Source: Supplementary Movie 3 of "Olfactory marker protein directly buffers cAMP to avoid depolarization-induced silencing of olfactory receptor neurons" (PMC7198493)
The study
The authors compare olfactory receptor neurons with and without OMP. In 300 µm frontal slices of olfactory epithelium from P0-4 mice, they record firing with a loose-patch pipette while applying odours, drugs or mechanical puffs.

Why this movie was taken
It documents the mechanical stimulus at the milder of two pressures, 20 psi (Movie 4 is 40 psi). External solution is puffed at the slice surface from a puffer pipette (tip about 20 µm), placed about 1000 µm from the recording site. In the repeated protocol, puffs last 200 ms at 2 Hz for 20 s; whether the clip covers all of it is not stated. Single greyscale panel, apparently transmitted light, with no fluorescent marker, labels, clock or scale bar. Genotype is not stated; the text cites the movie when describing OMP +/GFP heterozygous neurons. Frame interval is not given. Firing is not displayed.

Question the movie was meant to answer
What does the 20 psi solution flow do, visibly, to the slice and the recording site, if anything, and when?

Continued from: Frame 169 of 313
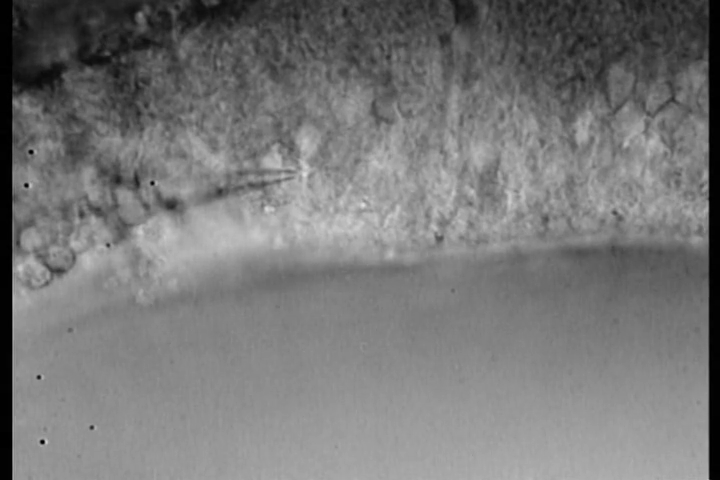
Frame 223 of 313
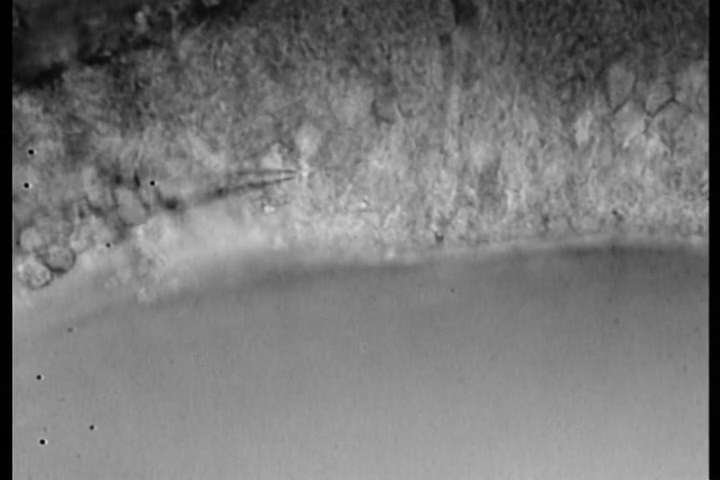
The epithelium is at rest from frame 169 to 223, through four beats of the old rhythm, so a regular puff train is no longer acting on it here. Pushes on the earlier schedule would have fallen near frames 170, 185, 200 and 215, yet the cell borders, rounded cells and bright cells at the pipette tip stay sharp throughout. The edge clump also keeps its lobes, apart from slight slow rearrangement, and since it took several frames to recover after each earlier push, a similar one would be hard to miss. A single skipped puff at frame 155 is therefore very unlikely; the train has stopped, or at least no longer moves the tissue.

Compared with frame 169, the sheet, its free edge and the cells at the electrode lie in essentially the same places. The earlier loading has therefore left no visible deformation or delayed slip, as expected of an elastic sheet. Lasting effects on the neuron's cilia, cAMP signalling or seal resistance would not show.

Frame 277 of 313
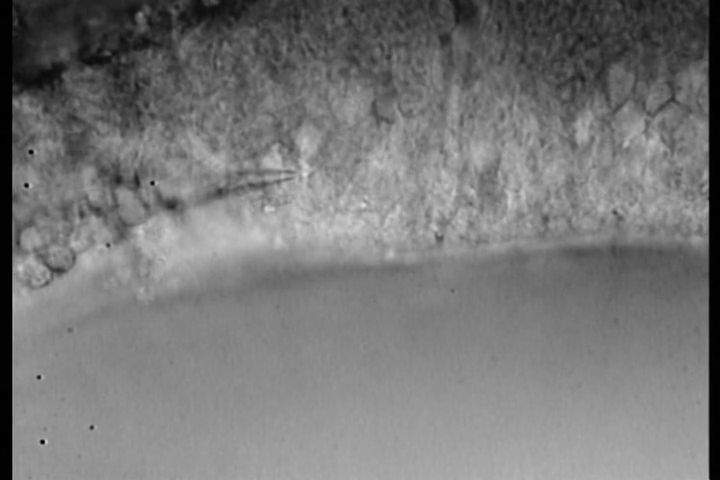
The epithelium remains at rest from frame 223 to 277, through four more beats of the old rhythm. The cell borders, the rounded cells at the end of the sheet and the bright cells beside the pipette tip stay sharp throughout. With so many beats passing without a push, the visible puff train has almost certainly ended.

Compared with frame 223, the sheet and recording site show no visible creep, tearing or slip. The edge clump's lobes look only subtly different, which probably reflects settling or a slight change in focal depth, since they do not move together during this stretch. The neuron therefore still lies beside its electrode with no visible lasting displacement, as expected if junctions and matrix returned the sheet elastically to its original position. At about 30 frames per second, the whole clip would last roughly 10 s, too short to show the full 20 s protocol.

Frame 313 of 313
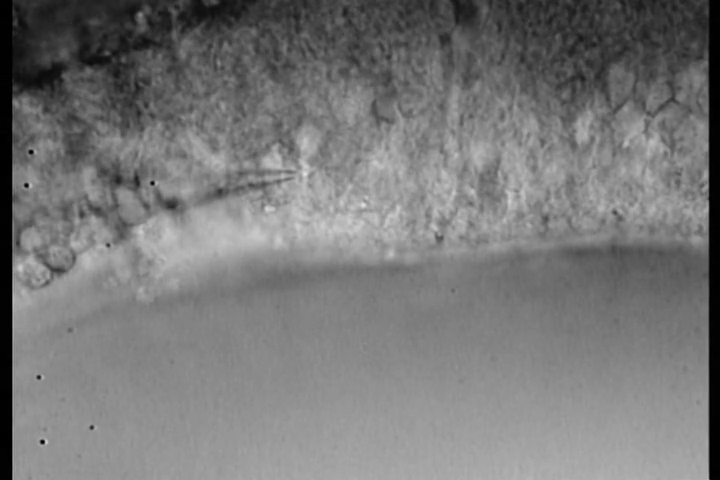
The epithelium ends the clip at rest. The cell borders, rounded cells, bright cells at the pipette tip and edge clump essentially keep their places from frame 277 to 313, through two more beats of the old rhythm. No train is therefore visibly acting at the end.

Taken together, the 20 psi flow probably displaced this slice in six brief pushes, beginning at frames 65, 80, 95, 110, 125 and 140. The sheet moved mainly in depth, came back into focus within three frames and lost a small sideways offset over about six. Its long stillness since then argues against lasting creep or slip at the recording site. Junctions and matrix probably supplied the restoring force.

The neuron likely shifted briefly against its electrode with each push, so the mild puff was not motionless for the tissue. Whether any firing came from pressure-sensitive cAMP signalling in the cilia or from strain at the soma and seal cannot be decided here.

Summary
Olfactory receptor neurons sit in a junction-bound sheet, with sensory cilia at the free edge and somata deeper, where the recording pipette probably touches one. In other work, odorants raise ciliary cAMP to drive firing, and some of these neurons also respond to pressure; no firing is shown here.

The epithelium rests through frame 64. It is then displaced six times, with onsets at frames 65, 80, 95, 110, 125 and 140. This even spacing of 15 frames would match 2 Hz if recording ran near 30 frames per second. Each time, cells blur while the pipette tip stays sharp, so the sheet probably moves mainly in depth. It is in focus again three frames after onset, but most of it still lies slightly toward the pipette's shaft, by about 4% of a rounded cell's width. That offset fades by about six frames after onset; a clump on the free edge takes several more.

No similar displacement follows in any later frame. At frame 313 the sheet and recording site look essentially as at frame 1, consistent with elastic recovery through junctions and matrix.

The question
The movie answers the visible part clearly: flow at 20 psi probably jolts the whole visible slice, including the recording site, six times. Frame 125 shows a push at its height, and frames 139 to 146 show rest, push and recovery. Frames 79, 159 and 313 show the cells back beside the pipette tip, without visible tearing or lasting slip.

The cause is not directly shown, since flow and puff timing are invisible here. The rhythm, abrupt onset and stop support puffs. So does the companion 40 psi movie, apparently of the same field: it has six pushes with the same spacing, stronger blur and about three times the sideways offset three frames after onset. This fits a pressure-dependent displacement, though it does not show whether flow moves the tissue directly or jolts the preparation. Actual depth, force, seal integrity and the neuron's response cannot be judged.

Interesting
1. The sheet refocuses in about three frames, but its small sideways offset ends near the time an assumed 200 ms puff at 30 frames per second would end. The large movement may follow the onset transient and the small one the continuing flow, while cilia experience shear throughout. The two time courses are well supported, their relation to flow less so. Tracer beads, a puff trigger signal and simultaneous recording would test this.

2. The edge clump darkens, pales and regains its lobes after the sheet has sharpened. It could be tethered mucus with slow viscous return, which might prolong load on nearby cilia. The lag is clear, but its identity is uncertain. Mucin labelling and mucus removal would help.

3. The recorded cell probably moves against its fixed pipette, so seal strain could mimic or add to ciliary mechanosensitivity. Relative motion of the surrounding tissue is clear; an electrical effect is unknown. Moving the slice without flow, monitoring seal resistance, blocking cAMP signalling and imaging calcium without a pipette could separate these.

